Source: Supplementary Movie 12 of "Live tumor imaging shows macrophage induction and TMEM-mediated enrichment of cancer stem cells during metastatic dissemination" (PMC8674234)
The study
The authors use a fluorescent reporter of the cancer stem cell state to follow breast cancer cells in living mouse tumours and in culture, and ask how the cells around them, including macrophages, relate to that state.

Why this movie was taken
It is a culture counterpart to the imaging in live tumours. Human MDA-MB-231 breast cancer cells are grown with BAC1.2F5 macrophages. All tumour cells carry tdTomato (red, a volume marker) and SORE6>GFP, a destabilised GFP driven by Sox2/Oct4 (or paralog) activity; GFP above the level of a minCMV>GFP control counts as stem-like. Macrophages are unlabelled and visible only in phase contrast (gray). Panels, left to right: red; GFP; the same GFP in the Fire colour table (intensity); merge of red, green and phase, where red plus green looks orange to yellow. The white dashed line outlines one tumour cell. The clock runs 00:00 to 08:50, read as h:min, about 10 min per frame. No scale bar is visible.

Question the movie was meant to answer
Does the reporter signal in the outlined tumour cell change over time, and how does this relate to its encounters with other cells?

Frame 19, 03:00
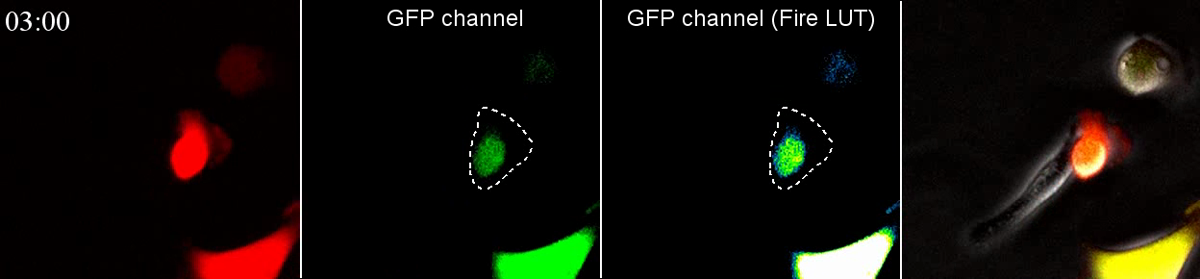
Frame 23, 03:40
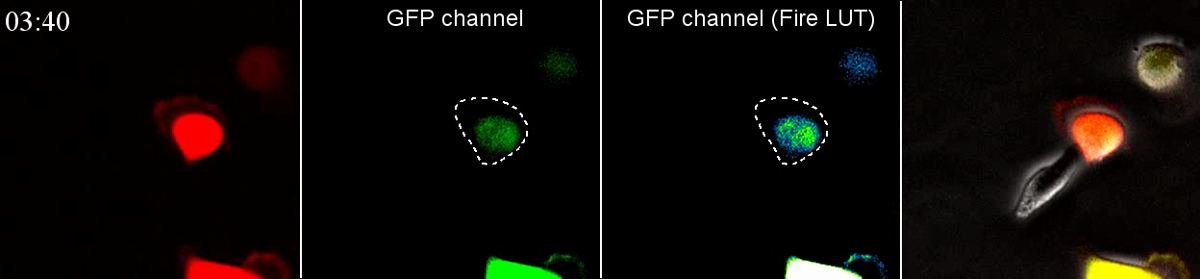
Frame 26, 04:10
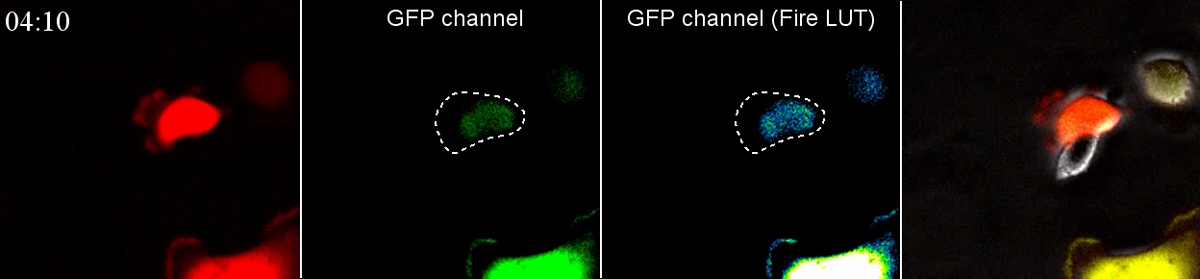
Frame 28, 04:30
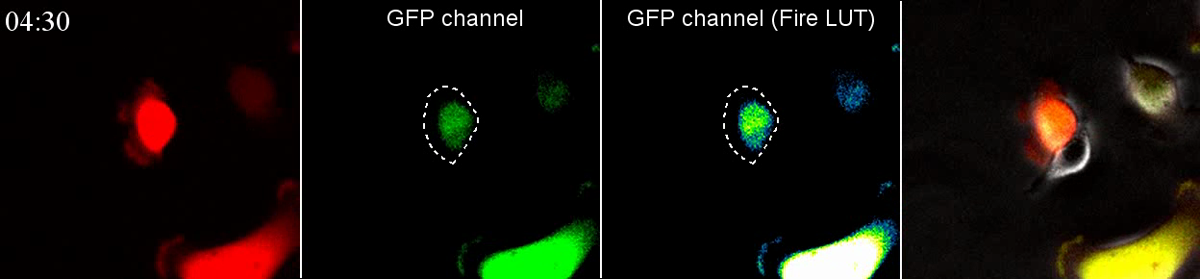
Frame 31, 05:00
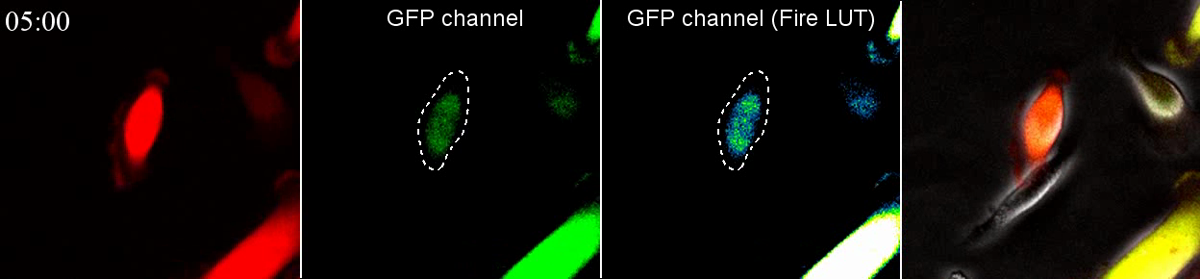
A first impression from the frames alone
Slow reporter ramp beneath fast shape-driven swings, sustained through gaps in macrophage contact. Frames: GFP rises and falls within 10 min as the cell compacts and spreads. At similar projected area, however, it climbs gradually from about 03:00 and is highest at 08:50 in an elongated body, without a matching visible rise in tdTomato. The signal does not fall back when the macrophage lets go at 06:10-06:20 or 08:10-08:20. Knowledge: a destabilised GFP follows promoter output with an hours-long lag. Inference: a slow ramp without a plateau may mean graded or cumulative Sox2/Oct4-type activation, or a response to soluble factors, rather than a switch at first touch. Slower GFP degradation, cell-cycle progression or spontaneous state drift would look similar. Saturated tdTomato and the lack of a contact-free control limit the claim.

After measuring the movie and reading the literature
Slow reporter rise hidden beneath shape-driven brightness swings
In one cancer cell (1 of 1 outlined) the stem-cell reporter creeps upward over about six hours of a nine-hour movie, but the rise is modest, the large quick changes in brightness follow the cell rounding and spreading under a display that hides dim signal, and whether macrophage contact causes the rise is untested here.

What this movie cannot test comes first: one outlined cell, no contact-free phase that matches it in shape, saturated red, and no steady control after frame 34. Cause is therefore untested.

The two time scales the first reader saw are both present. The quick one mostly reflects cell shape. When the cell draws together its GFP jumps, and when it spreads GFP drops; change in log GFP correlates -0.91 with change in projected area over 53 steps. A dim neighbour with unsaturated red behaves likewise, its GFP vanishing while red is still visible. The supplement explains why: the colour bar in Fig S6b starts at 100 counts. A rounder cell crosses that floor and looks several times greener. The first visible jump after the stated 00:40 contact, 9 to 44 display units by 01:10, coincides with shrinkage from 2578 to 1847 pixels, and floor-restored total GFP there is flat or slightly lower at the best-fitting background. At a background of 80 counts or more some rise would remain, so this depends on a number the paper does not give.

Beneath it lies a slow rise. Of 36 frames from 03:00 on, 26 have an early partner of equal area and red saturation, and the later frame is brighter in every compared pair. The partners are only 11 frames, all after the stated touch, so this shows a rise during contact history, not induction from a pre-contact state. The adjusted slope is 9.2 units/h, while red at fixed area does not rise. The likely fold is 1.3-2.5, not the 6.8 displayed.

Evidence against a strong reading: the log slope is the same before and after 03:00, so no onset can be named; the neighbour is flat over frames 1-31 but drifts up a little over 16-31, so shared drift is less well excluded than I first wrote; frames 43-51 alone show no clear rise; the gaps are too brief to test decay; and in Movie 10 red doubles along with GFP.

In the paper's populations, contact matters: an insert blocks the increase, contacted cells convert about three times as often, and Notch blockade lowers SORE6+ numbers. That weakens the soluble reading, but does not separate a switch with slow reporter filling from cumulative activation. The source already presents this cell as rising and plots an average climb to 3.5 h; a referee called the change very modest. What remains is a measuring caution about floor-clipped, shape-uncorrected intensity, and one cell still rising past 3.5 h.

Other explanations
Tests needed and not possible here: unsaturated ratio, contact-free SORE6 cell, contacted minCMV cell over time, GFP half-life, cell-cycle marker.
Switch at first touch, slow reporter filling: for, contact from 00:40 and repeated contact later; against, still rising 8 h on, beyond the 3.5 h average curve. Not excluded, ~40%.
Cumulative or graded response to contact: fits a rise without plateau; gaps too brief to test. ~20%.
Soluble factor: 3 um insert abolished the increase in the population (Fig 4e). ~5%.
Spontaneous drift, growth or cell cycle: 1.3-1.5x over 9 h is a size growth could give; about 7% of uncontacted cells convert (Fig 4f). No red rise at fixed area speaks weakly against. ~20%.
Focus, gain or residual shape: neighbour is flat over frames 1-31 but rises slightly over 16-31. ~15%.

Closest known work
PMC8674234 (source, opened): nearest. Same reporter ramp, as an average to 3.5 h and as this very cell in stills. Left as new: only the shape and display-floor effect on the trace, and continued rise past 3.5 h in one cell.
PMC11087053 (opened): fly Notch hubs keep a memory after withdrawal, though transcription does not persist; background only.
PMC7619482 (opened): in fly neuroblasts contact length, not duration, distinguished transcribing cells; speaks against assuming duration-integration.
PMC11438702 (opened): SORE6 in MDA-MB-231, GFP-negative cells regain GFP (2.07% control, 23.2% doxorubicin-resistant); flow cytometry, no kinetics.
PMC6706658 (abstract only): sustained Notch-driven transcription.

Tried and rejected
GFP/tdTomato ratio: red saturated. GFP in unsaturated red edge pixels: rises (R 180-235 band 5.9 to 45.0) but partial pixels and clipping make it qualitative. A plateau over frames 36-51: not supported after area adjustment; 43-51 unresolved. A distinct late onset: withdrawn, because the log slope is constant and the hinge moves with the offset. 'Neighbour shows no rise': narrowed, since sub-windows after frame 16 are positive. Step worse than hinge at every offset tried. First Movie 10 segmentation failed, replaced by a tracked circle. A first script for a check failed on syntax.

